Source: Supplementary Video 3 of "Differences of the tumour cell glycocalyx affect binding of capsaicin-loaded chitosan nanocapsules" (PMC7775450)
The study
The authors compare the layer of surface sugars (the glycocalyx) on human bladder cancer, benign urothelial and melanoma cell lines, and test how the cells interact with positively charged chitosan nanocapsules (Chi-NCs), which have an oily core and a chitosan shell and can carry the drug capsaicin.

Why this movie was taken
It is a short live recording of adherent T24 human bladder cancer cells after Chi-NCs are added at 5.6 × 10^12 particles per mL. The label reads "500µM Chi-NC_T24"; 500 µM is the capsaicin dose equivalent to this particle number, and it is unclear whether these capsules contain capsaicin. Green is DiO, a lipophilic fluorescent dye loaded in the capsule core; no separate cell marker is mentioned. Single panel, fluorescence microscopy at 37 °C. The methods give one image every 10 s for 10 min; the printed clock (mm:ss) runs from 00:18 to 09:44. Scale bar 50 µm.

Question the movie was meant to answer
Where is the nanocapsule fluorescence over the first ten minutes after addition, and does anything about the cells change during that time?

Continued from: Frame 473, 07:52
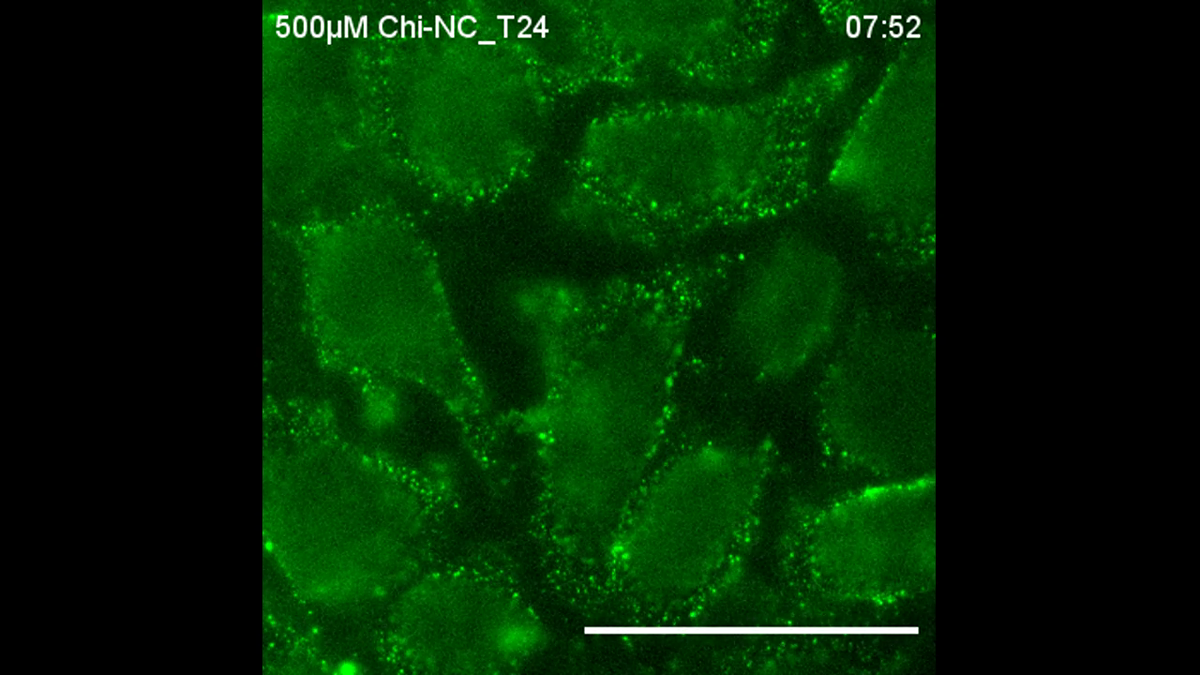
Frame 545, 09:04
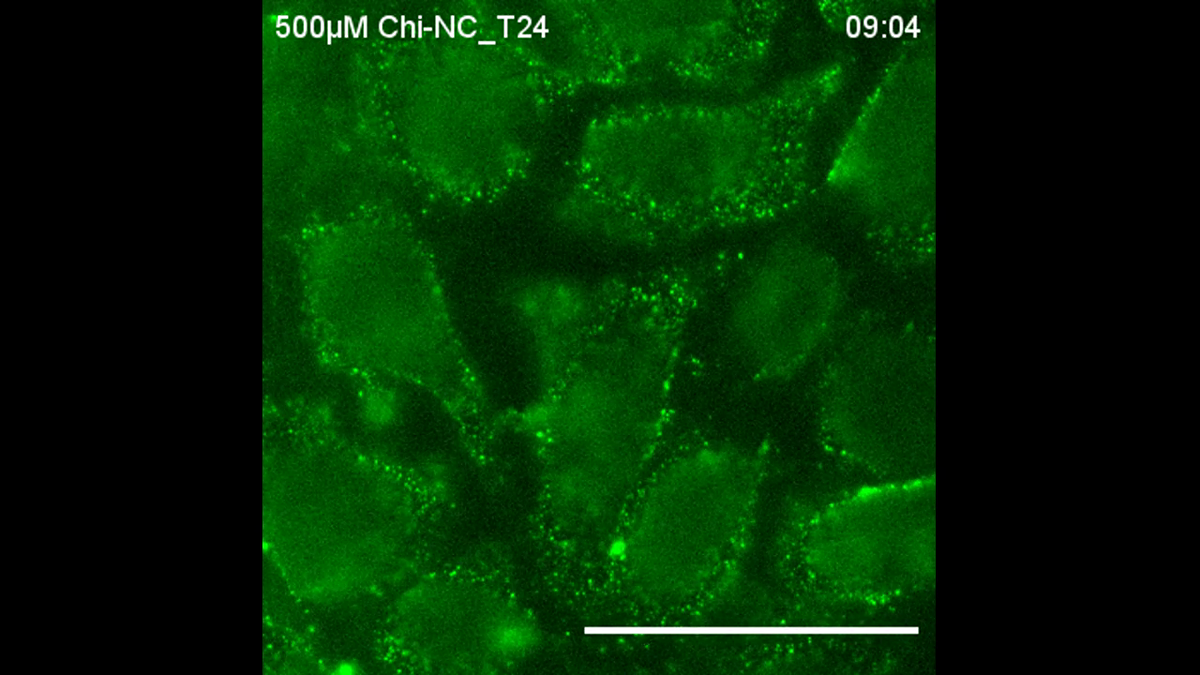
The T24 cells keep the shapes they had reached by 07:52, while capsules held at one contact are probably gathering into a larger aggregate. The cluster on the lower elongated cell's cleft-facing flank, a loose group of puncta at 07:52, becomes one compact, bright body about 2 µm across by 08:28-08:40 and stays at the cell edge to 09:04. Capsules could be coalescing, or membrane movements could be drawing their anchors together; an added clump or a small focus shift could look similar. It has not moved into the cell body, so uptake is not shown.

The punctum facing the oval cell has now lasted about two minutes, which supports attachment. Outlines and marginal beads otherwise shift by only about half a micrometre, mostly leftover drift, and the oval cell neither contracts further nor re-spreads. Cell bodies gain no lasting DiO, so the visible cargo remains mainly peripheral, without a perinuclear cluster or definite blebs.

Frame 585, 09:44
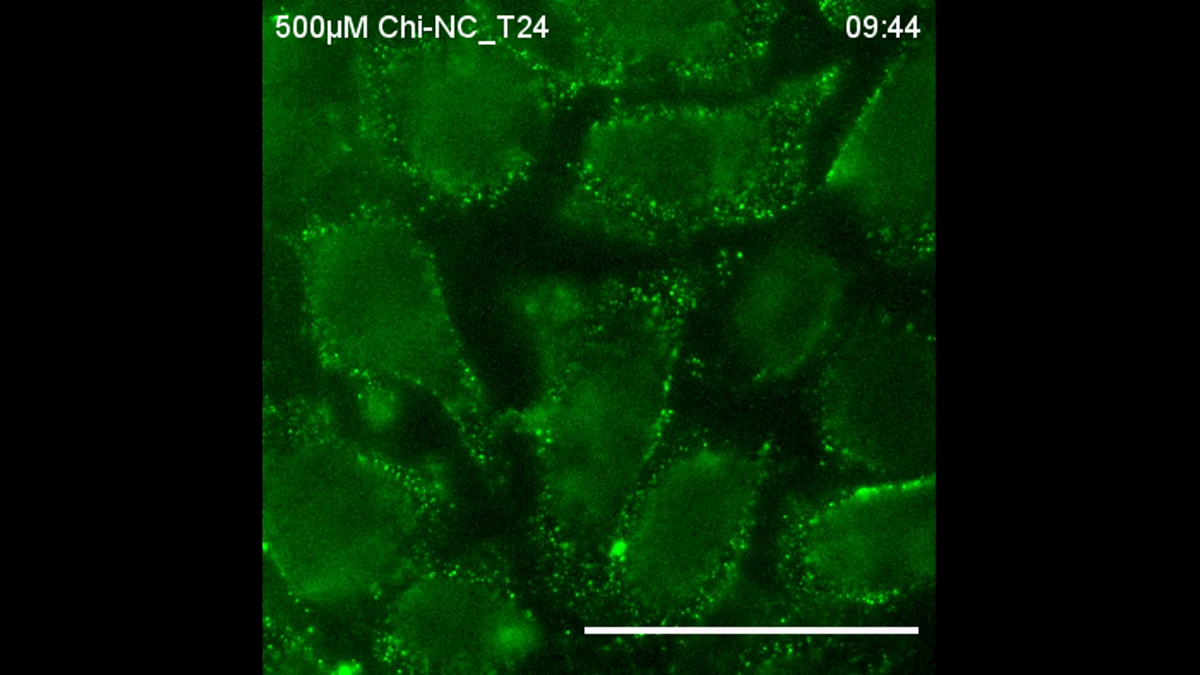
The T24 cells hold their shapes through these last 40 seconds, and their capsules stay at the periphery. Beads along borders and junctions keep their pattern, and the compact DiO-rich body on the lower elongated cell's flank neither breaks up nor moves inward. It has now been compact for about a minute, which favours a stable, tethered aggregate over a passing clump. The punctum facing the oval cell also persists. Bodies and gaps dim slightly together, probably from bleaching, focus or clearing medium, so dye is not visibly accumulating inside. The oval cell's rim looks a little clearer against its dimmer interior, without further contraction.

Across ten minutes, then, capsules bind quickly and stay mostly at the margins, plausibly on anionic glycocalyx sugars, while a few cells round modestly and then settle. Shallow uptake of single capsules cannot be excluded, and without an untreated comparison here the rounding cannot be attributed to capsules.

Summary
T24 cells present a glycocalyx that is typically negatively charged, and the chitosan shell carries positive amines, so capsules should stick electrostatically before any endocytosis. DiO reports the oily core, or dye that has left it. At 00:18 the cells show only faint patches under haze. Fixed puncta appear from about 00:21, and by 00:38 many line cell margins. Two field-wide surges of diffuse light occur, the second saturating the field by about 00:57 and gone by 01:25. Both add evenly over cells and gaps without amplifying cell contrast, and one drop takes a single second, so they are overlying fluid or stray light, not uptake. About a quarter of the earlier beads are found in place afterwards, more than chance; the others reflect new binding or a changed focal plane. Between 01:28 and 01:37 a gap opens beside two elongated cells, and by 02:25 another cell has pulled in a ragged margin, dragging a bead with it. By 06:40 one cell is a compact oval. Shapes then largely stabilise. Puncta increase to about 05:30 and stay mostly peripheral to 09:44, including a compact body formed on one cell's flank by about 08:30.

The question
Partly answered. DiO fluorescence is first mostly diffuse, then persists as puncta at cell borders and junctions, with dimmer signal over cell bodies (01:20, 04:16, 09:44). Several bodies brighten diffusely against the gaps between about 02:30 and 04:16, and most of that then levels off or partly falls back. Thicker rounded cells, dye in membranes or surface capsules could explain it. No perinuclear cluster forms, so large-scale capsule uptake is not seen, but shallow internalisation cannot be excluded without a membrane marker or optical sections. The cells do change: comparing 01:20 with 04:16 and 09:44, several round modestly and gaps widen, in line with the slight detachment noted in the authors' caption, while others keep their outlines. No definite blebs or lysis appear. In the companion film of T24 at half this particle number, the cells stay spread over the first 45 minutes, but its optics and five-minute spacing differ and it is not an untreated control. The change cannot be attributed to capsules, capsaicin, handling or illumination.

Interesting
First, neighbours separate quickly and selectively: one space empties in under ten seconds, and the seam between two elongated cells at 01:20 is a beaded cleft by 04:16. Capsules may weaken adhesion or raise contractility, or light stress may. In kidney MDCK cells, unloaded chitosan nanocapsules opened junctions almost immediately and capsaicin-loaded ones more slowly [PMC4429556], which makes a shell effect plausible. I am fairly sure of the separation and unsure of the cause. Compare untreated cells, empty and capsaicin-loaded capsules, and ROCK inhibition.

Second, some cell edges carry a continuous DiO line while most are beaded (lower-right cell, 01:20 to 09:44). Dye may enter the membrane there, capsules may pack densely, or a steep membrane may be seen edge-on. My confidence is low. Label shell and core separately with a membrane marker, and use FRAP.

Third, loose puncta on one cell's flank became a compact body between 07:52 and 08:40. Polycationic capsules may cluster their anchors, capsules may fuse, or a clump may have arrived. My confidence is low to moderate. Track single capsules with actin inhibition, and after sialidase or heparinase treatment to test sugar dependence.

